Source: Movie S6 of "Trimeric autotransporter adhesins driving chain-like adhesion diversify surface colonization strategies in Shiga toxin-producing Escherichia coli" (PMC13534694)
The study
The authors film a clinical E. coli strain that grows as multicellular chains of connected cells through the adhesin EibG, and test how these chains behave on surfaces under fluid flow.

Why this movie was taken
It is part of the flow-chamber experiments. Bacteria (most likely JNEC-KY208Δstx1, with the Shiga toxin gene deleted) were attached to the glass of a channel 1.5 mm wide and 0.1 mm high, and LB medium was pushed through by a syringe pump at room temperature. The flow rate in this movie, and whether methylcellulose was added to raise viscosity, are not known. Single panel, phase contrast, no fluorescent label; bacteria look dark on grey. The printed clock runs from 00:00 to 02:22, most likely min:s, about 1 s per frame. Scale bar 50 µm.

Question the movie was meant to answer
What, if anything, happens over time to the shape, connections and surface attachment of the bacteria under flow?

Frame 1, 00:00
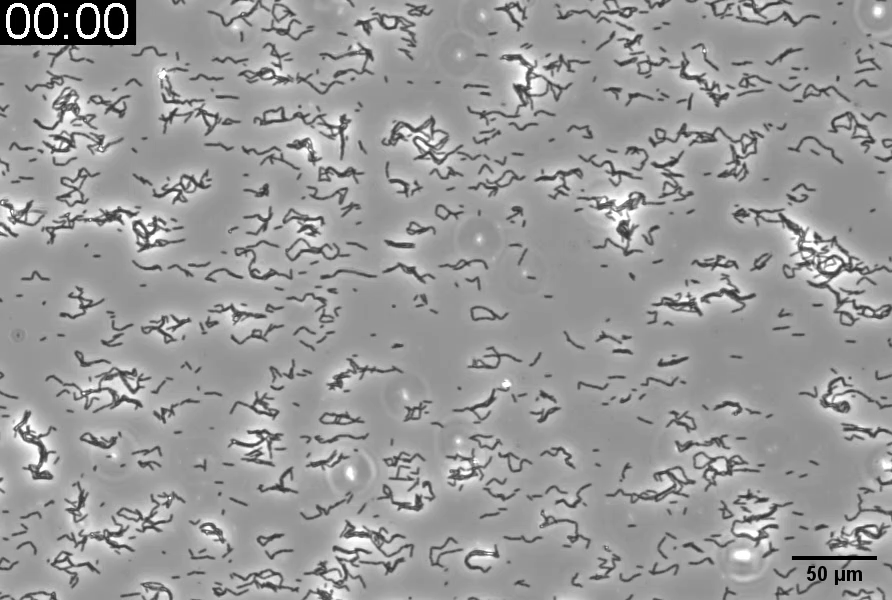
The system is an E. coli population held together, and probably onto the glass, by surface adhesins. EibG is a trimeric autotransporter adhesin: three protein chains form a barrel in the outer membrane and a stalk that projects from the cell, ending in an adhesive head. In this strain EibG is needed for growth as chains, presumably because sister cells stay stuck after division instead of drifting apart. Each junction should therefore act as a hinge that carries load, and each contact with the glass as an anchor. Flowing medium pulls on both, so the experiment asks which yields first: the anchors, the cell-to-cell links, or only the chain's shape.

At the start the bacteria densely colonise the surface in several forms: single rods and short pairs, chains of several cells with kinks where rods meet, closed loops, and branched tangles. The kinks suggest that cells are joined as separate rods rather than growing as one undivided filament. Many single cells and open chains lie along one shared axis, probably the flow axis, so the population may already have been combed by flow. Tangles keep rods at many angles, and their bright phase haloes suggest stacked cells, some perhaps lifted off the glass. One frame cannot show which segments are anchored.

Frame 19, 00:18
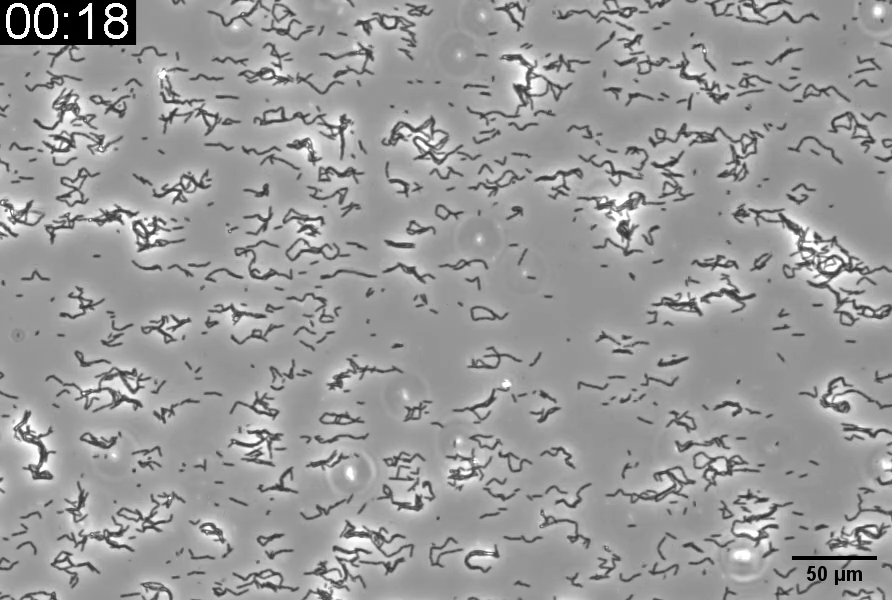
The anchors and cell-to-cell links hold under a slow flow: nearly every chain, loop and tangle keeps its place, kinks and branching pattern over 18 seconds. Attached single rods are just as fixed. Of about 170 short rods that can be matched between 00:00 and 00:18, only one turns by more than 20°, so they do not swing about a single pole. They are probably held along the cell side or at several points.

A second population is not attached. Roughly 150 small bodies, mostly single cells, tumble between rod-like and dot-like views as they drift rightward together over the colonised glass. Their mean speed falls from about 4 µm/s at the start to about 1 µm/s by 00:12 to 00:15. The shared direction and the shared slowing show that the medium carries them; swimming cells would scatter.

A short chain right of centre belongs to this drifting group. It passes over an attached group within the first ten seconds and has moved beyond it by 00:18, and the attached group keeps its shape. No attached chain visibly breaks, but drag at such low speeds is weak, so this is a mild test of adhesion.

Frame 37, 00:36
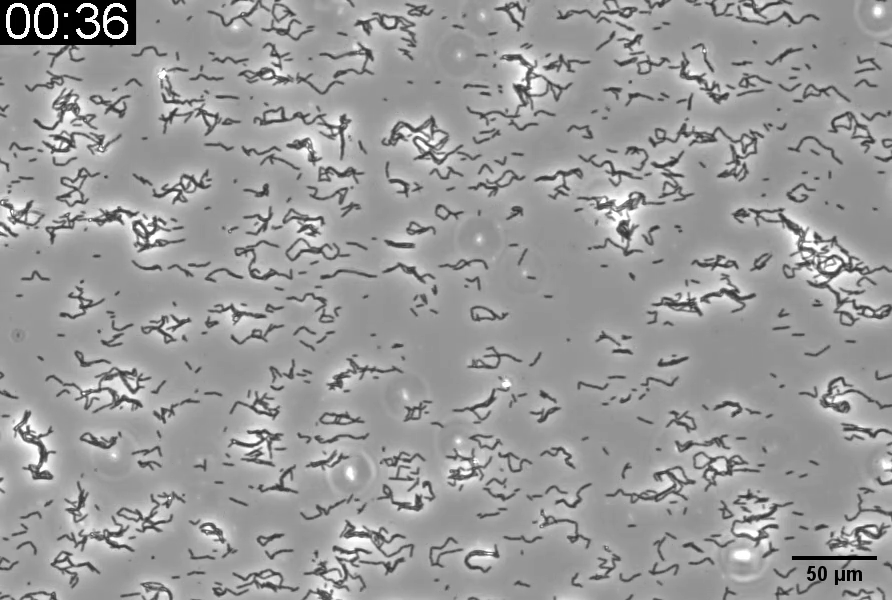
The adhesive network stays mechanically stable while the slow flow around it fluctuates. Long chains, loops and tangles keep their outlines and kinks, and none of the roughly 170 matched attached short rods turns by more than 20°, so neither cell-to-cell links nor glass contacts visibly yield. Eighteen seconds is also too short for growth at room temperature to reshape them.

The free cells report the fluid. Their rightward drift rises to about 11 µm/s by 00:24 to 00:26, nearly stops around 00:28 to 00:30, and reverses at 1 to 2 µm/s between 00:32 and 00:35. All of them change together, which points to unsteady flow in the channel and not to flagella. They tumble as they go, so their changing angles are not a sign of attachment.

A short chain enters the bare area at right, slows with the other free cells and drifts slightly back. It bends while floating, which fits flexible joints between its cells, and it has not anchored. The attached bodies therefore tolerate small changes and even a brief reversal of flow.

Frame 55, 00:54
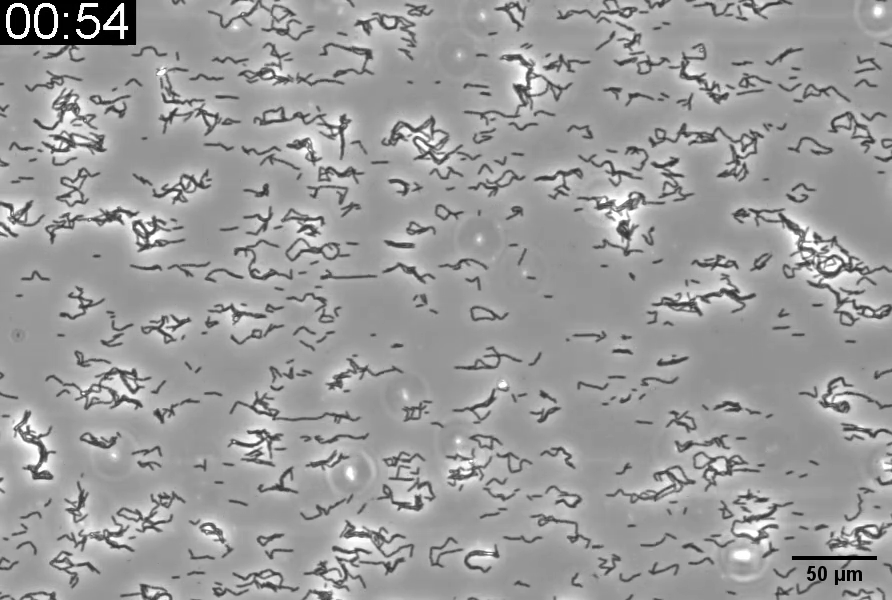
The flow has just strengthened sharply and now runs leftward, against the earlier drift. Free cells still moved rightward, at 1 to 3 µm/s for most of this interval and about 12 µm/s by 00:50 to 00:52. At 00:53 they vanish within one second, and the count of small dark bodies drops from about 370 to 270. Most attached short rods do not turn in that second. The population looks better aligned mainly because the tumbling free cells have been swept away.

Several attached chains yield in shape. At 00:53 a kinked chain right of centre pulls out leftward into a nearly straight line, with a hook left at its right, upstream end. By 00:54 a long chain in the left half is also straight, and a compact chain lower down pays out a long strand. The fast unfolding suggests that cell-to-cell joints bend like hinges yet carry tension, as EibG links should. A long chain near the upper right fails at once and loses nearly all its length at 00:53, with a short piece left in place.

Branched tangles and most loops hold, probably through several anchors. The earlier stability came under weak drag and was not a strong test of adhesion.

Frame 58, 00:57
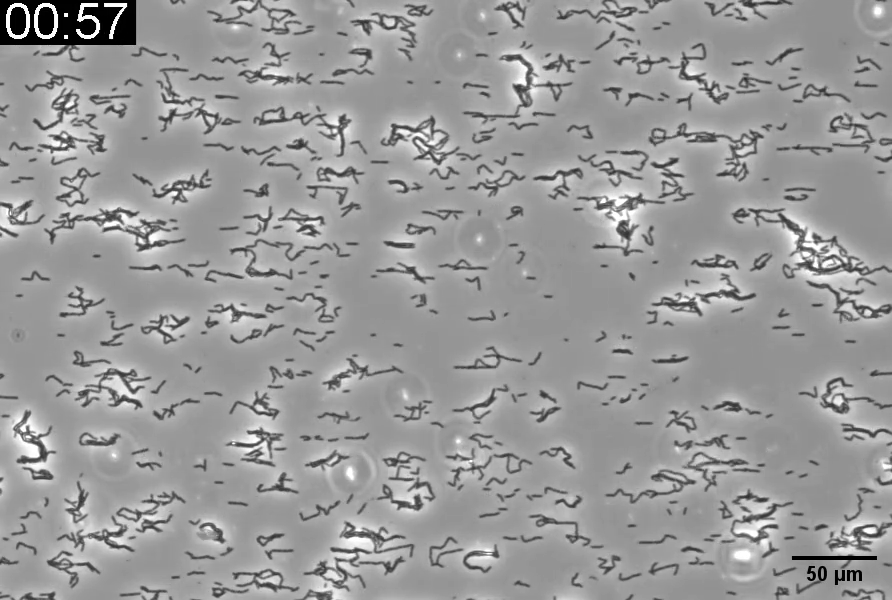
Sustained drag now breaks the straightened chains and begins to remodel the loops and tangles that held at first. The chain right of centre and the long chain in the left half lose their outstretched parts at 00:55, and the strand paid out lower down is gone by 00:56. In each case one or more cells stay at the right, upstream end. The glass anchor therefore probably outlasted a cell-to-cell link, although the break itself falls between frames. Straightening would have put the drag of the whole strand on the joint nearest that anchor.

Closed loops yield in different ways. One toward the right flattens into two nearly parallel strands, while a small one near the centre loses part of its outline at 00:57. That opening suggests a broken link, unless the loop was closed only by an overlap. A tangle on the left stretches leftward, supporting flow in that direction, and another right of upper centre sheds its looped side.

No free cells reappear, so the fast flow probably continues. Most attached short rods keep their place, including many that lie across the flow, so adhesion fails selectively rather than everywhere.

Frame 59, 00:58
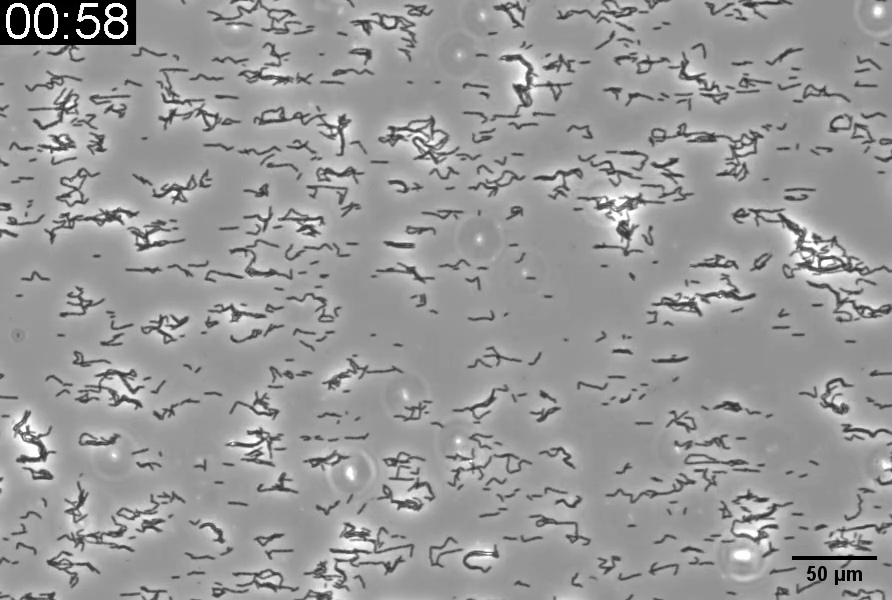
Drag now breaks up the larger attached tangles. The haloed tangle at the left edge loses most of its mass within a second and leaves a bent chain and a few short rods in place. The stretched tangle beside it loses its bridging strand, so two clumps stay put with bare glass between them, and a smaller tangle above also splits in two. Because pieces stay anchored on both sides of these gaps, cell-to-cell contacts probably failed there, although some strands may only have overlapped.

Loops yield too: one far to the right opens its outline, and a haloed ring low on the left becomes a single curved chain. Several halos fade with these losses, suggesting that raised or stacked cells often go first; they reach into faster flow and hang on neighbours rather than on glass.

Most attached short rods and surface-hugging chains hold, so load seems to concentrate on poorly anchored parts.

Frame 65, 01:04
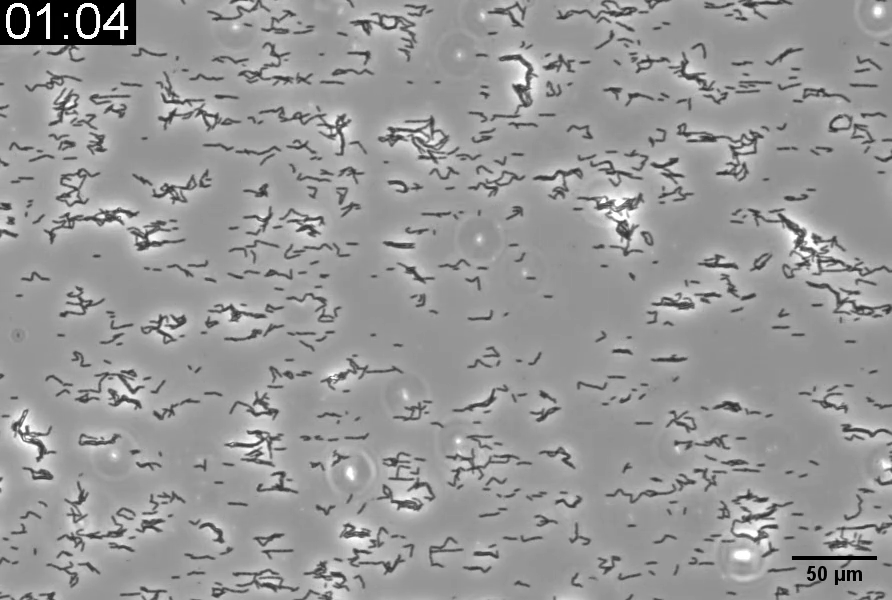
Drag now shortens the attached bodies piece by piece, and the clearest failure runs as a sequence: unfold, stretch, lose the free part. A curled clump at lower right opens at 00:59, trails leftward as near-straight strands by 01:01, and by 01:02 has lost most of its mass, with a few short pieces left at the upstream end. This strengthens the case for leftward flow and upstream anchors. It also suggests that some cell-to-cell links fail before the glass contacts, because remnants stay.

Similar trimming occurs elsewhere. A tangle right of centre loses its long strand early and keeps a compact clump. The large tangle at far right sheds its leftward hook, then loses its closed ring only by 01:04. A curved chain low in the centre holds until 01:02 and is reduced to short fragments by 01:03. Such delayed losses suggest that adhesive contacts give way in succession, perhaps as load shifts between them. About 7% of the dark cell area leaves in these six seconds, while most attached short rods stay in place.

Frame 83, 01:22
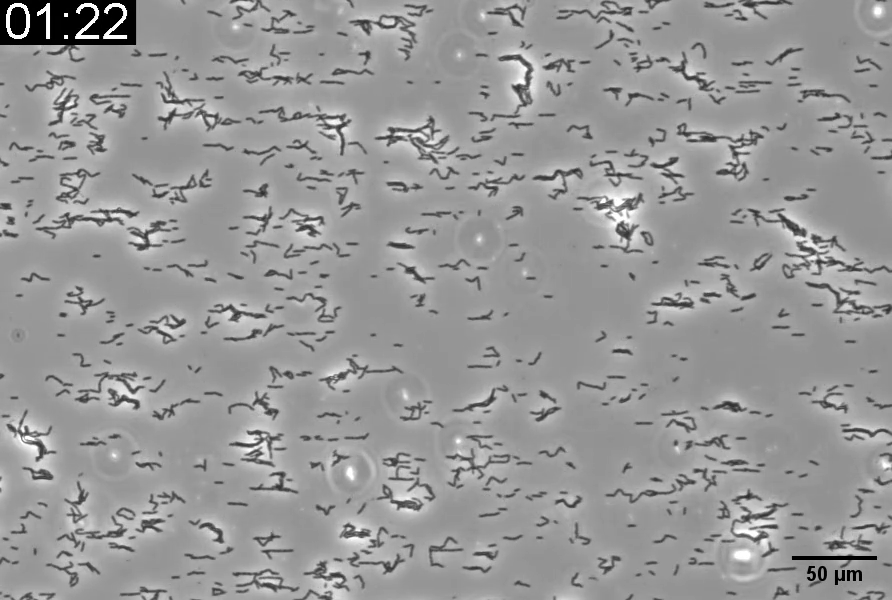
The population has entered a slower phase: the weakest attachments are mostly gone, and attached cell area is now lost about five times more slowly than in the previous six seconds. Most remaining bodies keep their place through 01:10 and no drifting cells reappear as they did under slow flow, so the slowdown probably reflects stronger survivors rather than weaker drag.

Several changes cluster between 01:10 and 01:15. A small ring at far right opens into a bent outline and is cut to short pieces by 01:22, a narrow loop at lower left is reduced to short segments, and the left tangle's free downstream end swings into line with the flow. The largest single loss comes at 01:15, when a thick bundle lying flat along the flow right of centre goes within a second and leaves only two short rods. This could mark a small rise in flow, or delayed failure under constant load. Lying along the flow does not guarantee attachment.

Another round comes by 01:22: the tangle at the left edge splays out downstream, and a neighbouring tangle farther up loses a connecting strand while pieces stay on both sides. That again suggests some cell-to-cell contacts yield before the glass anchors, although overlap without adhesion would look similar.

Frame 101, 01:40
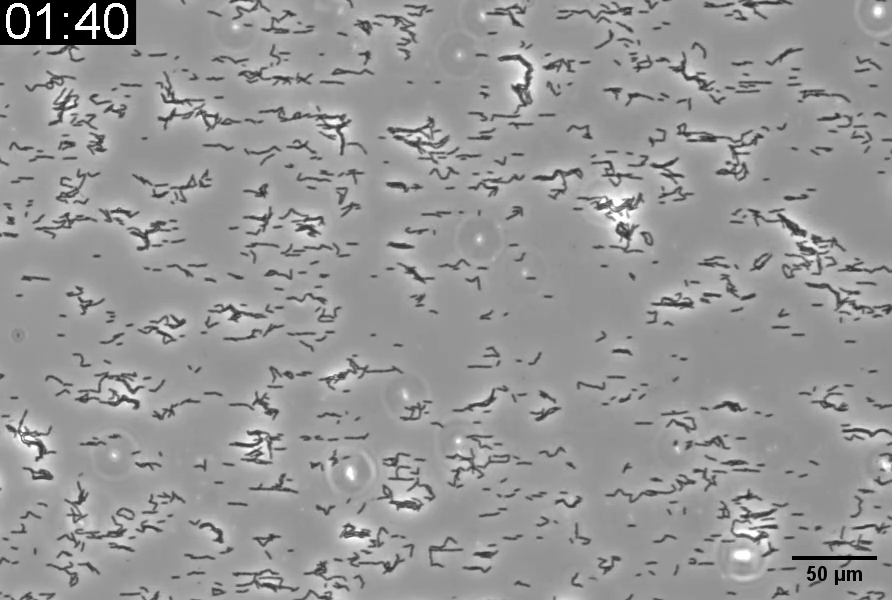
The population stays in its slow phase, with isolated yielding in bodies whose parts still cross the flow or extend freely downstream. At far left, a small zigzag chain pulls straight by 01:25 and then holds through 01:40. Below it, a compact tangle pays out a leftward strand by 01:28, and a hooked chain nearby swings into line by 01:31. Unlike the chains lost soon after straightening during the first surge, these bodies keep their hold. A secondary contact with the glass or a neighbour probably let go while a stronger upstream anchor remained.

Some links do fail. The long strand of the upper left tangle loses its middle part, leaving pieces attached on both sides, and the central tangle loses part of its leftward strand. With no visible wave of realignment, these scattered losses fit gradual bond failure under sustained load better than another surge, although flow was not measured. Flat, aligned rods and even several haloed clumps persist, so raised position alone does not determine which bodies detach.

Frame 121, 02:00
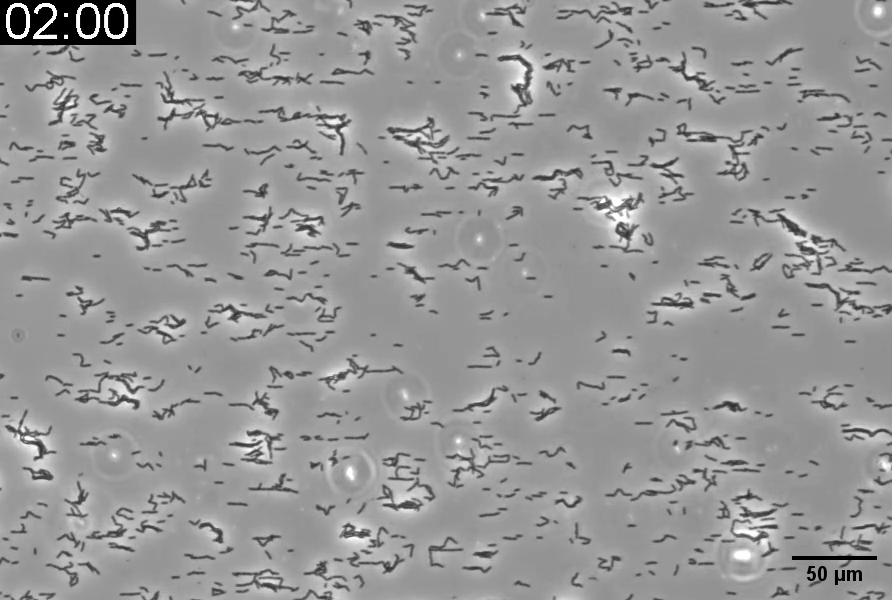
The attached population is now nearly at mechanical steady state: drag probably continues, but the surviving anchors and cell-to-cell links carry it with few visible failures. Less than 1% of the dark cell area is lost in twenty seconds. No tumbling, drifting cells cross the field as they did in the slow flow before the surge, and trailing strands stay stretched downstream, so a fall to that slow flow is an unlikely reason for the calm. The weakly held bodies have probably already been removed, leaving those with several contacts or a low, streamlined posture. The strands paid out earlier at far left also keep their hold.

Small changes continue. The closed loop beside the haloed clump right of centre has opened by 02:00 while the clump stays put, and a thick aligned body near the centre has thinned, probably by losing a cell or strand that lay alongside it. The loop's opening suggests a failed cell-to-cell contact, though an overlap slipping apart would look similar. The sparse, scattered changes fit occasional bond failure under steady load rather than a new surge.

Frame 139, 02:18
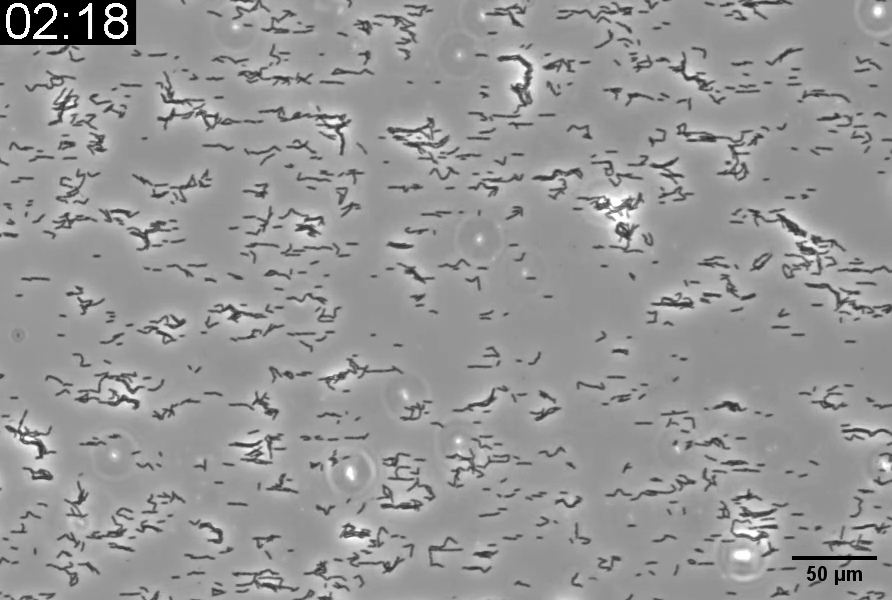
The attached population stays close to mechanical steady state, with adhesive contacts failing rarely and locally while drag continues. Single rods keep their alignment and nearly every chain and tangle holds its outline, including the haloed clumps and the far-left strands paid out earlier.

The few losses come one at a time. The haloed clump at lower left of centre sheds its upper strand between 02:09 and 02:12, but its remaining rods barely shift. Just below it, a branched chain loses most of its leftward arm only after 02:15, while the branched part stays attached. Downstream loss with an upstream remnant repeats the pattern of the surge, and suggests that a cell-to-cell link yielded before the anchor. A small hooked chain right of centre is also reduced.

Such separate, delayed failures in bodies that had held for over a minute fit occasional bond rupture under sustained load better than a new rise in flow. Growth or active release is not needed to explain them, though neither is tested here.

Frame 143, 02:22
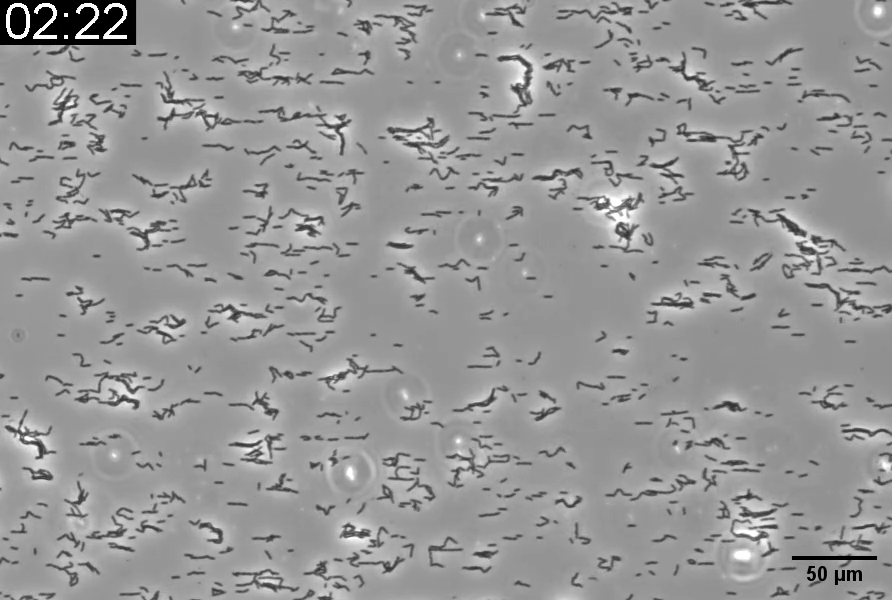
The attached population ends the movie close to mechanical steady state, with rare adhesive failures while drag probably continues. Over these four seconds nearly all single rods, chains, tangles and haloed clumps hold their outlines.

The clearest loss is in the open, looped tangle at lower centre. Its thick lower strand holds through 02:19 and is gone by 02:20, while the curved upstream arm and a small downstream group stay put. Cell-to-cell contacts at the strand's ends therefore probably failed, though it may only have rested against its neighbours. At 02:19 the aligned body near the centre that had thinned earlier also loses its downstream half, with its upstream cells left in place. Both parts already lay along the flow, so alignment lowers the risk of detachment without removing it. A small branched group at lower left also loses a short piece by 02:19.

Over the whole movie, flow straightens flexible chains, then removes poorly anchored parts, leaving a resistant remainder. What sets that resistance, whether EibG bonds, number of anchors or posture, cannot be separated here without a strain lacking EibG.

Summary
E. coli cells linked through EibG form chains, loops and tangles that also hold onto the glass. Each cell junction appears to work as a flexible, load-bearing hinge, and each glass contact as an anchor. From 00:00 to 00:52 the attached bodies, including single rods, barely moved, while about 150 free cells and a few short chains tumbled past. Their mean drift was mostly rightward, from near zero to about 12 µm/s, with one brief reversal, so drag was weak. At 00:53 strong leftward flow swept the free cells away within a second and pulled several kinked chains nearly straight. Between 00:53 and 01:04 the outstretched parts broke off, loops opened and tangles lost strands, often leaving cells attached at the upstream end. Attached cell area fell by about 12%. Losses then slowed steadily: the area was down about 18% by 01:40 and 20% by 02:22. The largest late loss was a flat, aligned bundle at 01:15. The sequence fits mechanical yielding; growth is too slow to explain the abrupt changes.

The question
The movie answers this partly. Shape clearly changes: free chain segments straighten at 00:53 to 00:54 compared with 00:00, while most attached short rods keep their angle. Connections probably break: straightened chains lose their downstream part and leave upstream cells, and by 01:04 many loops and tangles are separate pieces, although some strands may only have overlapped. Two companion movies of the study support this. In one, a chain filmed at high speed parts between two cells and the cells on one side stay attached; in another, labelled steps from 22 µm/s to 6.5 and then 22 mm/s align and trim similar tangles. Surface attachment fails selectively, since most short attached rods persist to the end. The close similarity of 01:40 and 02:22 suggests that the survivors resist continuing drag. The movie does not establish how much force was applied, which bond failed in each loss, or whether EibG provides the glass attachment; that needs known flow rates and an EibG-deficient strain.

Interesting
First, many chains and tangles leave short rods in place when they break. Some cell-to-cell links may therefore be weaker, or more heavily loaded, than glass anchors, and flow could release multicellular fragments while seeding cells stay behind. I am fairly confident. Labelling membranes, with collection of the outflow, would show where bodies break and what leaves.

Second, attached single rods hardly turned before the surge, and most of those lying across the flow still lay across it afterwards. EibG is enriched at cell poles in other work (PMC12511318), and a single polar anchor should let a rod swing. Single rods may therefore be held along their side, at several points, or by another adhesin. I am sure of the fixed angles but unsure of the cause. Staining EibG and comparing an EibG-deficient strain would help.

Third, some bodies failed more than a minute after the surge, without any visible realignment of the population. Load may pass from bond to bond until one gives way. I am moderately confident, because flow was not recorded. Survival curves at several measured constant shear stresses, with and without EibG, would test this.

